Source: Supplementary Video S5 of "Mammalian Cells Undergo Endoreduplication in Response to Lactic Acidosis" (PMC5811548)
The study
The authors expose cultured human cell lines to acidic medium, with or without lactic acid, in the range reported for solid tumours, and test whether this affects chromosome number and cell cycle progression.

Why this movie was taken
It follows cells through acid stress and after return to control medium. The cells are DLD-1 human colorectal carcinoma cells carrying the FUCCI cell cycle reporter: mCherry-hCdt1(30/120) makes G1 nuclei red, mAG-hGeminin(1/110) makes G2/M nuclei green, and S-phase cells, with both, look yellow. Fluorescence is overlaid on phase contrast, in a single panel, 20× lens. The printed label gives the medium: lactic acid pH 6.4 at the start, control pH 7.4 later; the paper puts the change at about 23:45 to 24:00. The clock is hh:mm, from 00:00 to 79:50. Images were acquired every 5 min; distinct movie frames appear to be about 10 min apart. A white arrowhead marks a cell to follow. No scale bar is visible in the two frames seen.

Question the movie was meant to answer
How does the marked cell proceed through the cell cycle during lactic acid exposure and after return to control medium?

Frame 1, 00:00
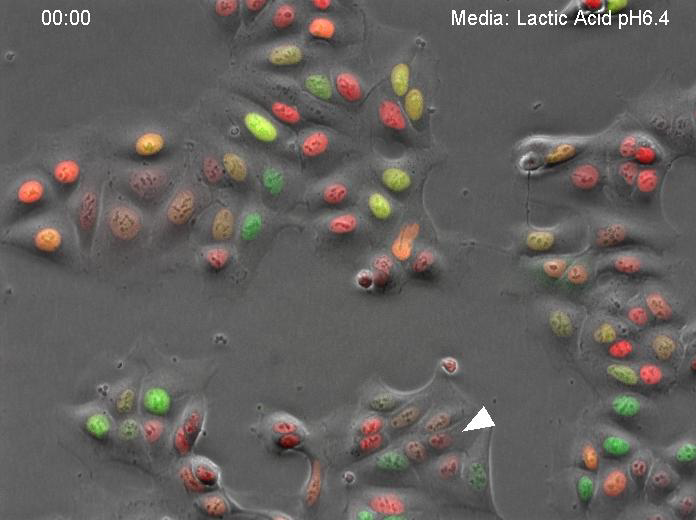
DLD-1 colorectal carcinoma cells grow here as flat epithelial islands, and their nuclei report cell cycle stage through two proteolysis switches. In FUCCI cells generally, SCF-Skp2 destroys the Cdt1 probe once S phase begins, so it accumulates in G1. APC/C destroys the Geminin probe from late mitosis through G1, so it builds up through S, G2 and early M. A normal cycle therefore runs from Cdt1 to both to Geminin, then back to Cdt1 in two daughters. A cell that loses Geminin and regains Cdt1 without dividing would have left G2 or M with doubled DNA, one way acid stress could alter chromosome number.

At the start of the lactic acid record the population is asynchronous: Cdt1-only, double-positive and Geminin-only nuclei sit within the same islands. Several close Cdt1-positive pairs are probably recent sisters, though one frame cannot exclude binucleate cells. Most cells remain spread and attached, while a few small, rounded, phase-bright ones at island edges may be dying or poorly attached. The arrowhead's axis runs to a weakly Cdt1-positive nucleus with no detectable Geminin, so the followed cell is most probably this one and in G1. A mixed nucleus just above it lies off that axis but is close enough to keep in view as the alternative.

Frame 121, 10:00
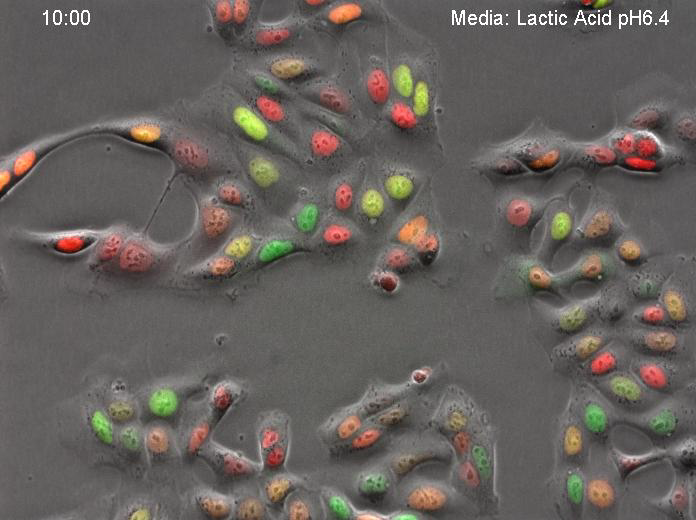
Acid-exposed cells stay in interphase over these ten hours, and at least one appears to leave G2 without dividing. In the upper island, a Geminin-dominant nucleus beside a Cdt1-positive neighbour turns mixed by 01:40 and Cdt1-dominant by about 03:20, then remains one nucleus, with no rounding or daughter pair. Premature APC/C-Cdh1 activation could produce this Geminin loss, though the movie does not show the mechanism or DNA content. The response is not uniform: two nearby double-positive nuclei stay so throughout, consistent with prolonged late S or G2, while several double-positive nuclei shift slowly toward Geminin, so S-phase progression continues in some cells.

The followed cell does not divide. The arrowhead disappears after 02:20, but its nucleus can be traced onward: it stays Cdt1-only until about 08:30, then gains a trace of Geminin, consistent with G1 ending in acid. The mixed neighbour gains Geminin sooner and is nearly balanced by 10:00, as expected for a cell already in S phase.

Meanwhile, contractile tension probably exceeds adhesion at the margins: cells of the left island retract after 06:40, opening a gap spanned by thin strands.

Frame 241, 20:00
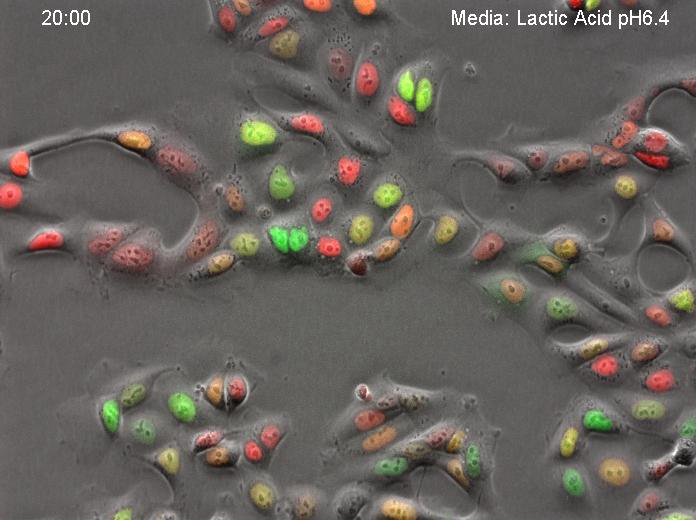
The acid-exposed population still advances into S and G2 but shows no mitosis, and another cell loses Geminin without dividing. The mixed nucleus beside the followed cell reaches a nearly balanced signal at about 12:00, then loses Geminin between 15:00 and 18:30 and is Cdt1-only, still single and flat. The followed cell is behind it and moving the other way: its Geminin climbs steadily until both probes are nearly equal by 20:00, consistent with slow S-phase progress in acid.

Elsewhere, a Cdt1-dominant cell at the lower edge of the central island moves outward from 15:00 and gains relative Geminin by about 18:20, consistent with S entry. Deeper in the island, a mixed nucleus becomes Geminin-dominant, consistent with S-to-G2 progress. Two bright Geminin nuclei end up side by side, but they are not daughters: they were separate at 10:00, and division should have cleared Geminin. The upper pair stays double-positive, so its prolonged state could be slow S phase as well as G2.

Motility continues: cells from the central and right islands meet and form a bridge by 20:00. A compact, dimly Cdt1-positive cell below the central island is drawn back to its edge but stays round and dark, so it is probably dead and carried along by its neighbours.

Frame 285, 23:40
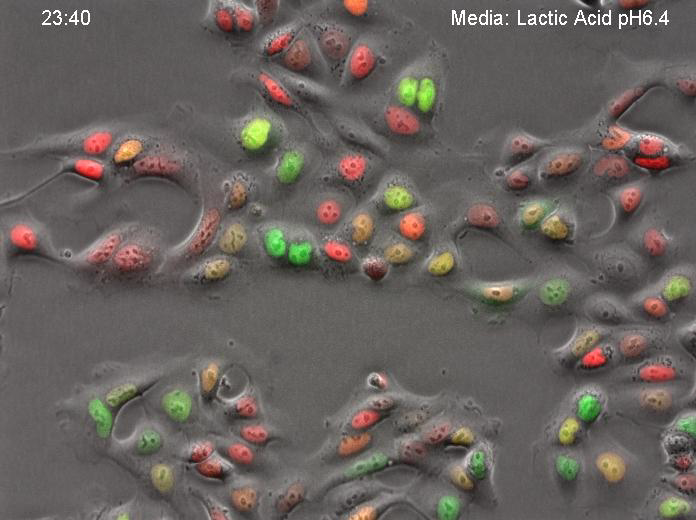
More cells now lose Geminin without dividing, strengthening the case for mitotic bypass under acid. In the right island, two neighbouring nuclei, one double-positive and one more mixed, become progressively Cdt1-dominant between 20:00 and 23:40. A dim mixed nucleus in the upper island shifts the same way, and a double-positive nucleus in the central island has begun to. Each remains a single nucleus with no rounding or daughter, and the change takes hours, unlike the rapid Geminin clearance at anaphase. Gradual APC/C-Cdh1 activation could explain this, with Cdt1 retained or reaccumulating as Geminin falls, so some double-positive cells are probably leaving G2 rather than in S phase. DNA content remains unknown, so re-entry from S is not excluded.

Other cells hold their state: the upper pair stays double-positive and the central Geminin pair stays bright, consistent with a sustained block before mitosis. Cdt1-positive cells from the left margin migrate back to the island, so motility persists. The followed cell ends its lactic acid exposure undivided and double-positive, with the two probes nearly balanced, so it is in S or early G2. The neighbour that lost Geminin stays Cdt1-only beside it.

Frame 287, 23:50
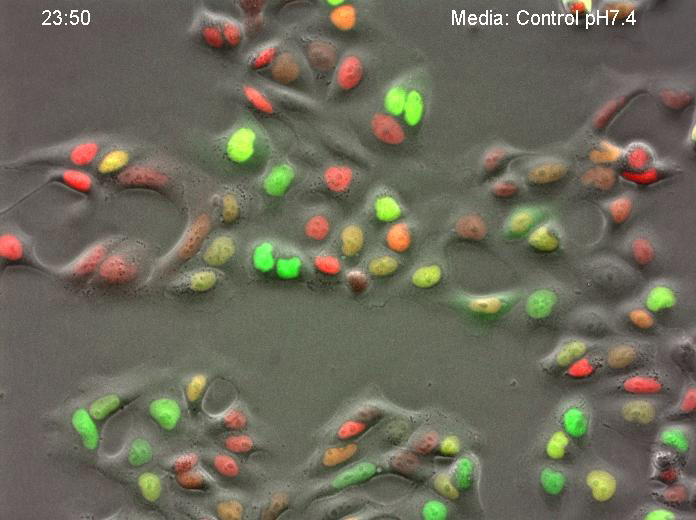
The switch to pH 7.4 has removed the acid, but no cell visibly changes cycle stage in these ten minutes. The mAG-Geminin signal strengthens at once in many Geminin-only and double-positive nuclei, and the space between cells brightens too. New Geminin synthesis could not build up so synchronously this fast, so the jump probably reflects the medium or imaging change, perhaps with a small effect of recovering intracellular pH on mAG. Reporter ratios before and after the switch should not be compared directly. The earlier Geminin losses still stand, because they were gradual and confined to certain nuclei.

The islands stay attached through the exchange, with neighbours in the same arrangement. A small phase-bright cell on the lower central island disappears, so it was probably loosely attached or dying and washed away. The upper and central Geminin-positive pairs remain interphase nuclei, so acid removal has not immediately released them into mitosis. The followed cell is still a single double-positive nucleus. Its signal tips toward Geminin in this one step, but that shift falls under the same imaging caution.

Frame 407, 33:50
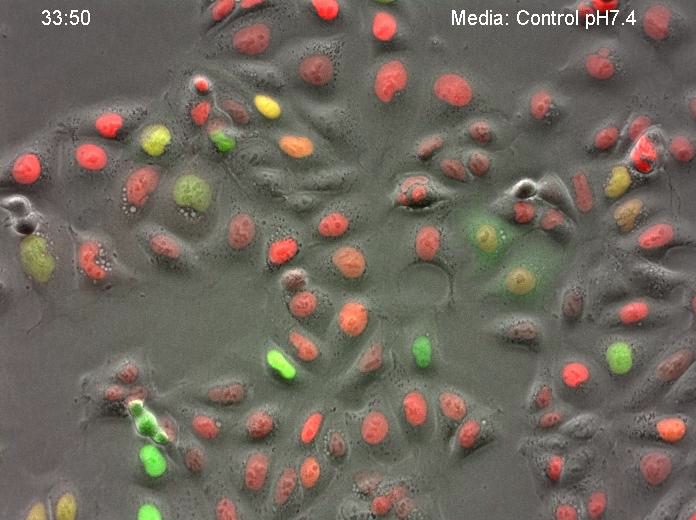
Return to pH 7.4 releases Geminin-positive cells into mitosis, supporting a reversible block before mitosis under acid. One cell of the central pair spills its probe by 25:20 and has divided by 26:20, and rounding spreads through the islands until about 32:10. Geminin-dominant nuclei fall from about a quarter of those counted at 26:40 to one in sixteen at 33:20. The upper pair divides in turn: one cell leaves two dim Cdt1-positive nuclei by 30:30, and the other rounds by 31:50, splits while still Geminin-positive at 32:10 and clears the probe ten minutes later. Those cells had therefore probably finished S phase. Restored intracellular pH probably permits Cdk1 activation, though this is not shown.

The followed cell does not use this exit. It stays double-positive until about 27:00, then loses Geminin gradually and is Cdt1-only by about 32:00, single and flat throughout, so it apparently bypasses mitosis after the acid is gone. Two central double-positive nuclei do the same, one beside the dark round corpse and a larger one that began losing Geminin in acid. The followed cell's neighbour stays Cdt1-only. Another central Geminin cell rounds at 31:20 and becomes a phase-bright, fragmented Cdt1-positive cell, through abnormal division or death.

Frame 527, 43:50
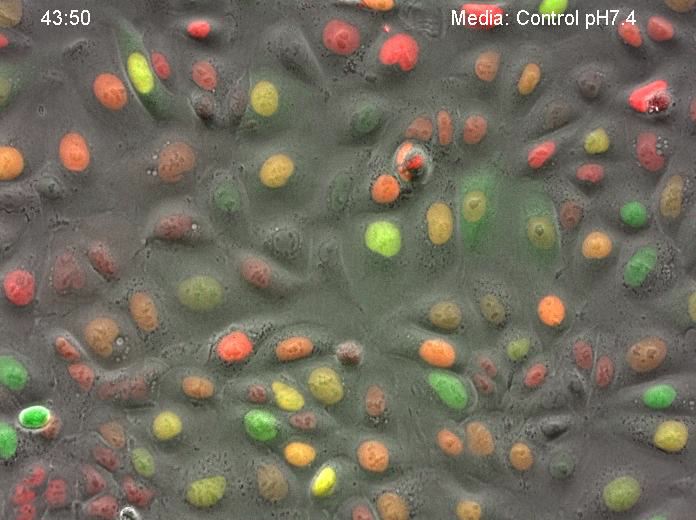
After the wave of mitosis, recovering cells move from G1 into S phase, so the acid-treated population is cycling again at pH 7.4. Cells that skipped mitosis join them. The followed cell stays Cdt1-only until about 38:30, then regains Geminin slowly and is mixed by 43:50. Its neighbour, which lost Geminin in acid, is ahead: it passes parity at about 40:20 and is Geminin-dominant by 43:50. A large central nucleus that went from double-positive to Cdt1-only between 20:00 and 30:00 also becomes Geminin-rich. None divided in between, so each has probably begun to replicate again without mitosis. In other cells, losing Emi1 restraint of APC/C lets Geminin fall and DNA re-replicate (PMC1810247), but DNA content is not shown here.

Remaining Geminin cells still divide. A left-side cell contracts at 38:50 with Geminin spread through it, consistent with nuclear envelope breakdown, and leaves two dim Cdt1-positive daughters by 40:30. A bright central Geminin cell stays flat until about 41:00, then spills its probe and is replaced by two small daughters by 42:20, so release is staggered.

Two large neighbours with mixed nuclei and cytoplasmic Geminin barely change and may be arrested. Migration and division together close the gaps into a nearly continuous sheet.

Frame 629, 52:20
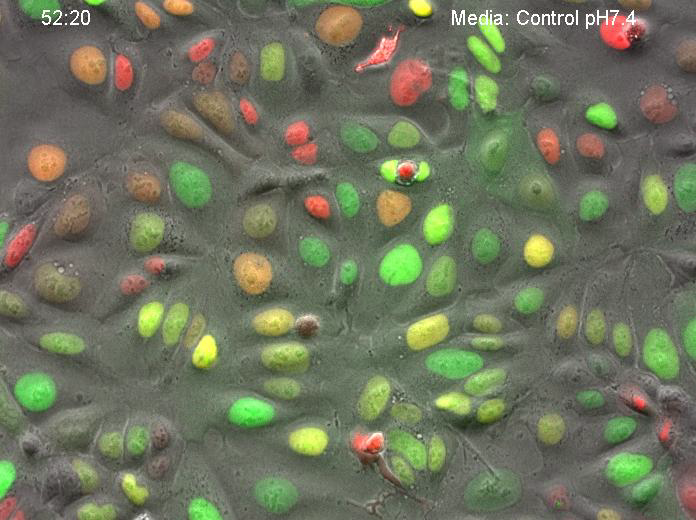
Much of the population at pH 7.4 now passes through S phase into G2 as a loosely synchronized cohort. In one central cluster, Cdt1-dominant and mixed nuclei drift toward Geminin over hours while staying single, consistent with the earlier wave of mitosis having aligned their G1 phases. The followed cell belongs to this drift without having divided: its probes are balanced at about 48:30 and Geminin leads by 52:20. Its neighbour has been Geminin-only since about 45:30. The large central nucleus that bypassed mitosis grows further and becomes Geminin-dominant, as expected for late S or G2. One of the two large cells with cytoplasmic Geminin also loses Cdt1, so it is progressing slowly rather than arrested.

Mitotic exits continue, and their Geminin loss is abrupt even after delay. A lower-left cell that has been rounded since at least 41:20 clears it by 45:50. In the upper left, three neighbours divide in turn between 45:50 and 48:50, which accounts for the group of small, strongly Cdt1-positive nuclei there. A lower-central cell becomes contracted and Cdt1-positive after 51:00, either exiting mitosis or dying.

The central Cdt1-positive remnant sits against curved nuclear material that gains Geminin, so it is probably a corpse on or inside a living, cycling neighbour.

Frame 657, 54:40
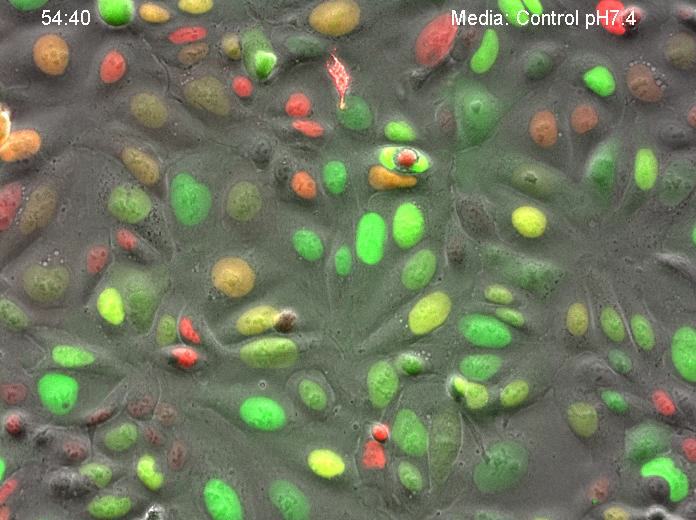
The synchronized cohort now begins a second wave of division at pH 7.4. In the central cluster, one Geminin-only cell releases its probe into the whole cell by 53:30, consistent with nuclear envelope breakdown, then clears it by about 54:00 and leaves two dim daughters. A cell above it does much the same slightly earlier. By 54:40 several other cells show diffuse Geminin, and one has contracted, so more are probably entering mitosis.

A strongly double-positive cell left of centre also divides: it contracts by 53:00 and yields two bright Cdt1-positive daughters by 53:30. Their Cdt1 probe was probably largely inherited, so double-positive cells are not necessarily in S phase, and bright Cdt1 does not require long G1 accumulation.

The followed cell does not join the wave. Its Cdt1 fades to a trace by 54:40 and its nucleus is nearly Geminin-only, so it is probably leaving its second S phase for G2. Its Geminin-only neighbour and the large central Geminin nucleus also remain single. The nearby Geminin nucleus now wraps further around the Cdt1-positive remnant, strengthening a cell-in-cell interpretation.

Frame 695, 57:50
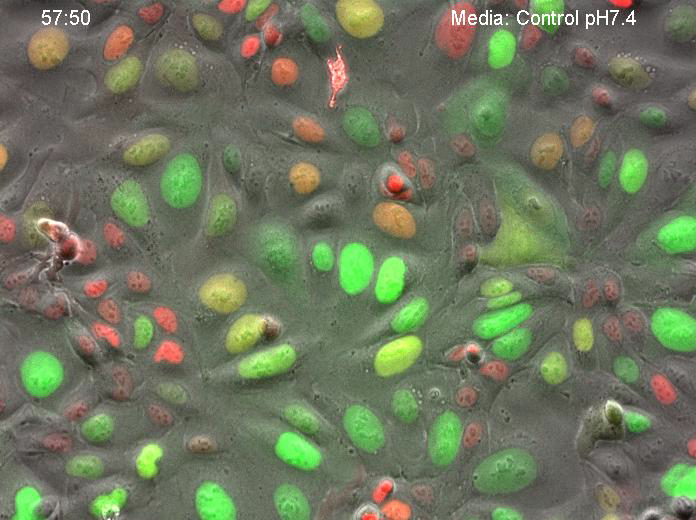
The second wave of mitosis spreads through the pH 7.4 population, so far more Geminin-negative, dim Cdt1-positive small nuclei lie among the remaining G2 cells. A diffuse-Geminin cell in the lower centre gives two such nuclei by 55:10. A neighbour rounds at 55:40 and leaves Cdt1-positive nuclei beside a phase-bright body by 56:20.

The cell wrapped around the Cdt1-positive remnant also enters mitosis: Geminin fills the rounded cell at 55:40 to 56:20, then vanishes by 56:40. The remnant persists against a curved Cdt1-positive nucleus, so the host probably divided with its corpse. In developing mouse cortex, cell-in-cell structures accompany lengthened mitosis and abnormal cytokinesis (PMC9816111), but daughter number here is unresolved because a neighbour divides alongside.

The strongly double-positive cell right of centre loses its compact nuclear signal between 57:20 and 57:50 as both probes fill a broad, still-flat cell, probably through nuclear envelope breakdown. A shrunken, irregular cell at left may be dying. The followed cell, just above one of these dividing cells, is now Geminin-only and stays in interphase. So do its neighbour and the large central nucleus, each of which lost Geminin once before without dividing.

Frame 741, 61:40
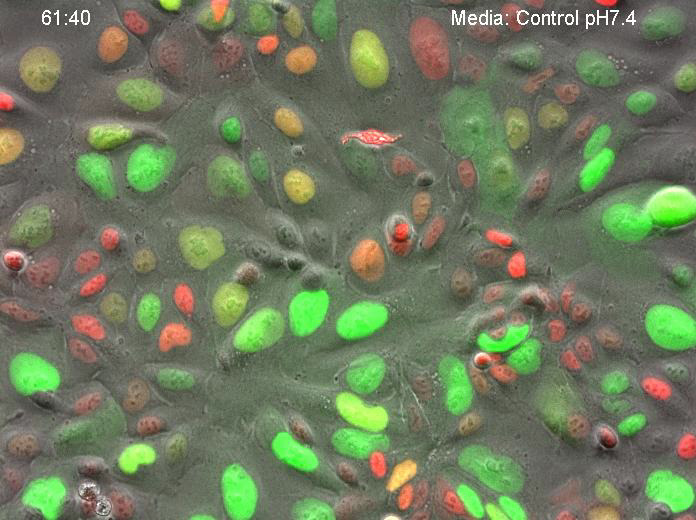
The second division wave continues at pH 7.4, adding more small Cdt1-positive nuclei as G2 cells leave mitosis. The broad double-positive cell right of centre contracts by 58:30 and yields two bright Cdt1-positive daughters by 59:00, supporting nuclear envelope breakdown. A large mixed cell at upper left becomes diffuse at 59:00, contracts at 59:40 and leaves two dim Cdt1-positive nuclei. The small Geminin cell beside the large central pair clears its probe between 61:00 and 61:40. The irregular left cell I thought might be dying resolves into Cdt1-positive nuclei by 59:00, so it was probably dividing.

The two large central Geminin cells still do not divide, consistent with prolonged G2. Two broad upper-right cells keep cytoplasmic Geminin for hours, so diffuse signal alone does not mark mitosis. The followed cell also stays Geminin-only and single, while many smaller cells around it divide. Its large neighbour, the one that lost Geminin in acid, is bent into a crescent by 60:30 around small Cdt1-positive daughters of an adjacent division, through either crowding or another cell-in-cell event.

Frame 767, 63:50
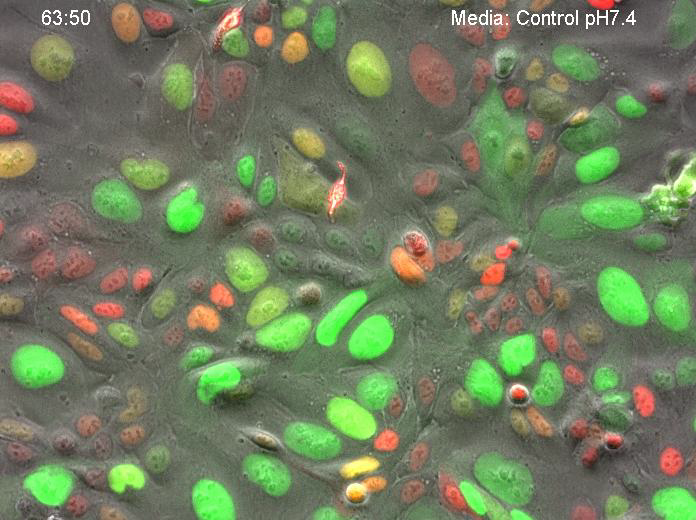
The second division wave still runs at pH 7.4, and one Geminin-positive cell goes through a violently disordered mitosis or dies. In the left-central cluster, a compact Geminin nucleus fills its cell by 62:20, the cell splits into two contracted bodies by 63:00, and two dim Cdt1-positive nuclei remain at 63:30, so envelope breakdown to division takes under an hour. A mixed cell above it follows a similar course by 63:30. Its neighbour turns diffuse at 63:50, probably just entering mitosis.

The bright, rounded Geminin cell at the right margin throws out blebs and long processes from 62:20 and is ragged by 63:50, with Geminin dimming but not gone. The probe has not yet shown whether APC/C will clear it, so death and a late, abnormal mitotic exit both remain possible.

The followed cell's large neighbour loses its crescent shape and separates from the Cdt1-positive bodies, which favours crowding over stable cell-in-cell. One large central Geminin nucleus is squeezed into a rod, but both stay undivided, consistent with persistent G2. The followed cell also remains single and Geminin-only.

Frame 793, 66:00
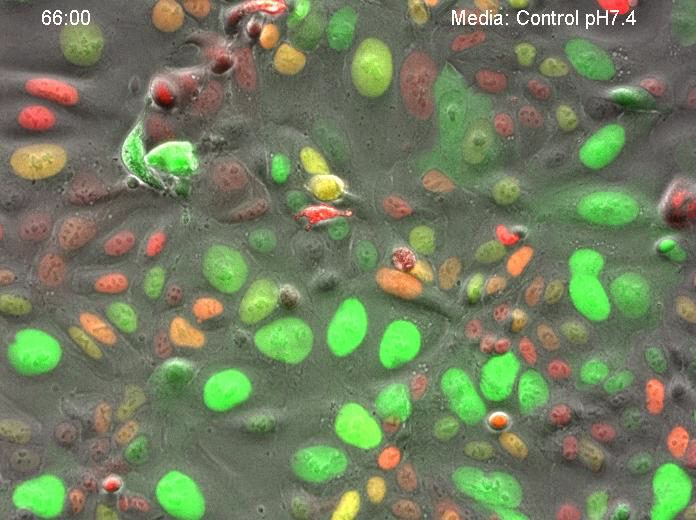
Mitotic exits at pH 7.4 now differ in speed. A lower-left cell with mixed signal goes diffuse by 64:10 and contracted and Cdt1-positive by 65:00, as expected for prompt APC/C activation. In the upper left, two mixed cells contract by 65:20 and one to two rounded Cdt1-positive bodies appear by 65:40 to 66:00, though their daughters are unresolved. Beside them, a Geminin cell contracts with long retraction fibres by 64:40 and still holds its probe at 66:00. The double-positive cell beside the shrivelled Cdt1-positive cell takes two hours to round up without clearing Geminin. Both are probably delayed in mitosis, perhaps by unsatisfied spindle checkpoint, or dying.

The blebbing right-margin cell loses most Geminin by 64:20 and contains several separate Cdt1-positive bodies, so it more likely left mitosis abnormally, with a fragmented or multinucleate outcome. Its survival is unclear.

The large central pair stays undivided, its rod-shaped nucleus now oval again. A large right-hand Geminin nucleus pinches into a dumbbell with its probe still nuclear, so this is deformation rather than anaphase. The followed cell and its large neighbour also stay single and Geminin-only.

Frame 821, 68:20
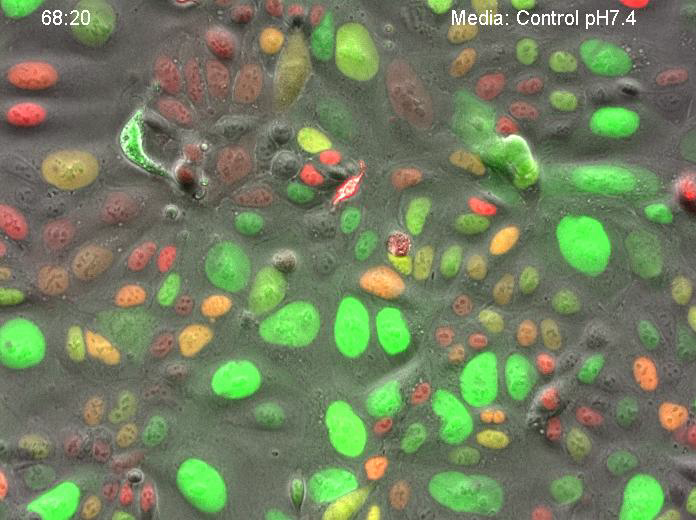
Recovering cells at pH 7.4 keep leaving mitosis, and the delayed ones now diverge. The slow double-positive cell beside the shrivelled Cdt1-positive body clears Geminin by 66:20 and yields two bright Cdt1-positive daughters by 67:10, so it was delayed rather than dying. Next to it, a small Geminin cell goes diffuse by 67:40 and is replaced by two dark, Geminin-negative bodies by 68:20, a prompt exit. In the upper left, a contracted Geminin cell loses its probe by 66:40 but then blebs into an irregular, faintly Cdt1-positive mass, suggesting failed division or death after APC/C activation. Its crescent-shaped neighbour still holds Geminin and may be arrested or dying.

One cell within the broad upper-right Geminin region rounds by 67:10, then becomes twisted and phase-bright without clearing Geminin. This could be disordered mitosis or early death.

The dumbbell nucleus relaxes into one large oval, confirming reversible deformation. Like the central pair, it remains undivided with high Geminin, consistent with prolonged G2. The followed cell is in the same state, Geminin-only and single, for over twelve hours now.

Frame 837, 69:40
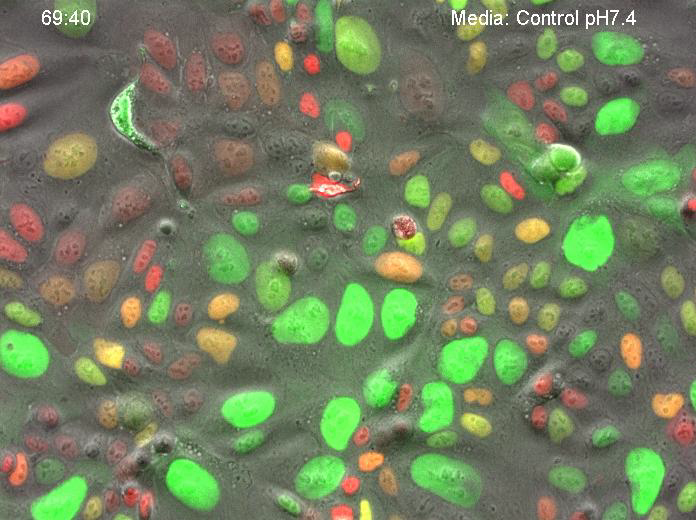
The second division wave accelerates at pH 7.4, and even strongly double-positive cells leave mitosis promptly. In the upper centre, a mixed cell already diffuse at 68:20 contracts by 68:40 and gives two bright Cdt1-positive nuclei by 69:00. A yellow-range mixed cell at the lower edge does much the same. A diffuse-Geminin cell on the left rounds up and leaves two small, dim Cdt1-positive nuclei. Above the shrivelled Cdt1-positive body, a mixed nucleus swells by 69:00, rounds, then loses much of its Geminin between 69:20 and 69:40, consistent with APC/C acting at anaphase; its daughters are not yet resolved.

The blebbing upper-left mass flattens into dim Cdt1-positive nuclear material, so I was too quick to suggest death. The crescent cell beside it still holds granular Geminin, five hours after contracting, and is probably arrested or dying. The twisted upper-right cell becomes a smooth, phase-bright sphere with a second lobe, still Geminin-positive, through prolonged mitosis or swelling before death.

The largest Geminin nuclei remain undivided, and so do the followed cell and its large neighbour.

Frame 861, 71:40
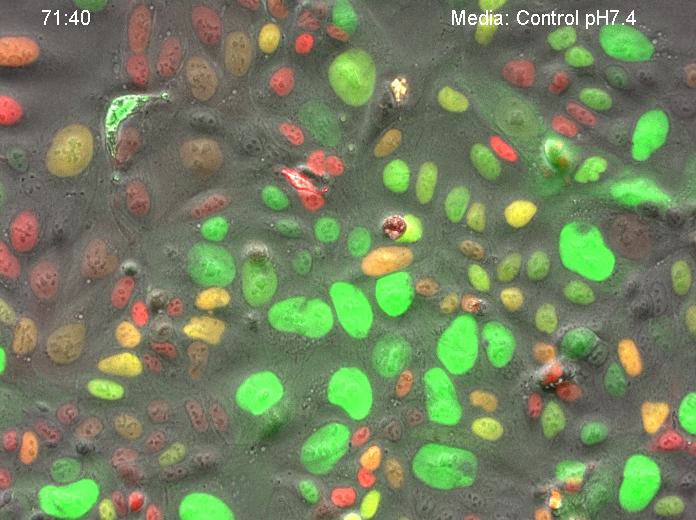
Recovering cells at pH 7.4 run both arms of the cycle at once: some finish mitosis while neighbours move further into S phase. A small right-central Geminin cell spills its probe by 70:20 and is a dark, Geminin-negative rounded cell by 71:00. A left-hand cell goes diffuse at 71:00, contracts by 71:20 and leaves dark bodies without Geminin by 71:40, so envelope breakdown to APC/C-driven clearance takes under an hour. Two more Geminin cells turn diffuse by 71:20, probably entering mitosis. The exit above the shrivelled Cdt1-positive body completes, with a bright Cdt1-positive pair beside it, though older neighbours blur their lineage. Meanwhile several Cdt1-dominant right-central nuclei gain relative Geminin, consistent with S-phase progress.

The spherical upper-right cell collapses into irregular, still Geminin-positive material, so it is probably dying. Its "second lobe" separates as a lobed nucleus, so I probably misread a neighbouring cell as part of it. The crescent cell still holds Geminin after seven hours, favouring death. The largest Geminin nuclei indent but stay undivided. The followed cell keeps high Geminin and does not divide while small neighbours around it refill with Geminin.

